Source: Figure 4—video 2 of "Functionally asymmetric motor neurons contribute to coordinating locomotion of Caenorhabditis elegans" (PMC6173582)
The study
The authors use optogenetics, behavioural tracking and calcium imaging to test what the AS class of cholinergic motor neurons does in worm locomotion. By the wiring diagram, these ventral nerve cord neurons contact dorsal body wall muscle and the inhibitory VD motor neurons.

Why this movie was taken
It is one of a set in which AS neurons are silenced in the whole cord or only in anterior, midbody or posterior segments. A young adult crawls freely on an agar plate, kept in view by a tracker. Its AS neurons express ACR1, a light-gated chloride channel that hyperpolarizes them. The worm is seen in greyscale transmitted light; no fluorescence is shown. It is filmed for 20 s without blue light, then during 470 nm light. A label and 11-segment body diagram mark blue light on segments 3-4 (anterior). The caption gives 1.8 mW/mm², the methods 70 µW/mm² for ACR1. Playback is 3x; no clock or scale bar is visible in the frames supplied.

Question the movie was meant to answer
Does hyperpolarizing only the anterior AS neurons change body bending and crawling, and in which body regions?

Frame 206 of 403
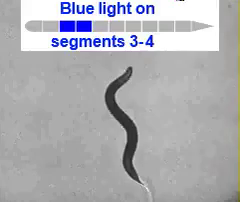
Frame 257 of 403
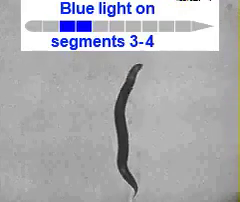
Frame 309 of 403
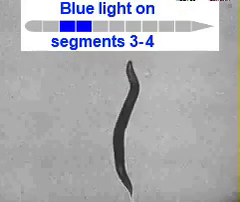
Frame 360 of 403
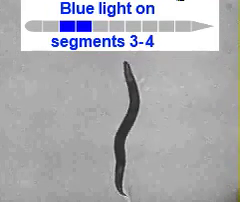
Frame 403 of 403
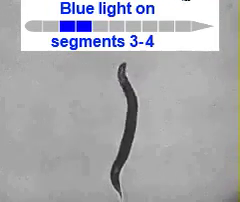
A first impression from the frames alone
Head swings become fast and small and stop entering the body. Seen: the nose and neck change direction repeatedly while the anterior body keeps one curve. At 391 and 403 the nose is hooked or the head forms its own small S ahead of a long shallow body bend. At baseline each head swing left a bend that travelled back. The worm was already slow by 257, so this is a later change of state, not the cause of the slowing. Inference: head circuits may run on their own when the anterior cord no longer follows or feeds back. Foraging-like head casting or a blue-light response are real alternatives in a single worm.

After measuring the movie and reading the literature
Head keeps swinging while body wave is blocked
In one worm whose front AS motor neurons are silenced with light, the head keeps swinging but the swings fade within the front part of the body, starting about five seconds after light rather than late in the film, as the paper already plots for such worms.

Three tests could not be run: light on worms without working ACR1, repeated pulses, and recordings from head neurons. The cause of the head's behaviour is therefore untested, and the anterior case rests on one worm.

A crawling worm starts each bend at its head and passes it backward. Here AS motor neurons in segments 3-4 are silenced by light from frame 206. The first reader saw, in the last 4 s, fast small head swings that no longer entered the body, and read this as a later change of state.

I traced the midline in every frame. Before light every head swing travels to the tail; afterwards swings persist but fade within the front part of the body. Bend amplitude at 45% of length, relative to the head, drops from 0.60 to 0.21 by frames 251-294 and is 0.17 at the end. So the uncoupling is real but starts within about five seconds, alongside the slowing. A weak delayed echo still reaches 30% of the body.

The late swings are small, 46-112 degrees against 136-167. Half-swings are also short, 9-10 frames against a mean of 16, and 9 of 15 three-swing runs under light are shorter than any in the dark. But this began at frame 235, slow swings intervene, and neither turn count nor angular speed rises in the last window.

Among the other ACR1 movies, whole-cord light repeats the uncoupling, so it appears in 2 of 2 movies with segments 3-4 lit. Midbody and posterior light give no early break, though both weaken late: the 45% ratio reaches 0.44 and 0.21. Short-swing runs are less selective: 2 of 10 whole-cord, 3 of 15 midbody and 0 of 7 posterior. Blue light on a worm whose AS neurons are excited leaves full waves, by eye, and retinal-free groups do not slow. Light alone is thus a poor account of the uncoupling, but remains open for the short head swings, as does ordinary foraging.

The paper already holds the core. Its text says anterior silencing hinders propagation in about half of animals and that head movement falls less than movement behind. Figure 4D II shows head bands fading near the lit segment, and Figure 4E shows the decline over seven animals. Fouad et al. separated head and tail rhythms by inhibiting the neck. What remains unreported in what I read, the shortened head swings, is weak and not specific.

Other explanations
1. Blue-light sensing. For the uncoupling, about 10%: full waves persist in the ChR2 movie and retinal-free speed is unchanged. For the short head swings it stays open, about 25%: no retinal-free head movement was measured.
2. Spontaneous foraging-like head movement as source of the short swings, about 50%: short small swings also occur in the midbody movie before and during light. Against: no baseline run of three in the anterior-lit worm is as short.
3. Lost feedback from the neck shortening head swings, about 15%: for, shortening begins within about 3 s of light here (frame 235) and recurs in the whole-cord worm; against, midbody light also gives 3 of 15, slow swings intervene, and neck-muscle inhibition lowers head frequency in PMC5780042.
4. Weak forward progress itself: bends on a stalled worm are not carried along the track. Contributes and cannot be separated from weaker neural coupling here (inference).
5. Tracking, compression or duplicate-frame artefact: under 5%; raw frames show the same.

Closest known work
PMC6173582 (source, opened): same experiment; states and plots persisting head motion with a blocked body wave. Left over: shortened head swings.
PMC5780042 (Fouad et al. 2018, opened): inhibiting neck muscles, neck cholinergic or B-type neurons stops head waves at the neck while head and tail oscillate separately. Same: head-body uncoupling from neck inhibition. Differs: cell class; there neck-muscle inhibition lowers head frequency and raises tail frequency, whereas here the body behind is slow.
PMC8560089 (head-muscle inhibition, relaxation oscillator) and PMC4854516 (RME neurons, head bend amplitude): abstracts only, not opened; background.
Nothing firm is left as new.

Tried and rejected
Late change of state at 360: rejected, ratios low from 251 and short swings already at 235. Sustained rise in head turn count or angular speed: rejected. Lagged correlation as coherence test: short windows with free lag stay high when amplitude has collapsed, so amplitude ratio was used. My earlier statement that the other stripes show no short-swing bouts was wrong for midbody: a check gives 3 of 15. Matching the movie to Figure 4D II: inconclusive. ChR2 movie: waves judged by eye only; the tracker labelled head and tail in reverse (the plot's lower end is the head). Coiled frames in the whole-cord movie, and midbody frames after 410, were left out.

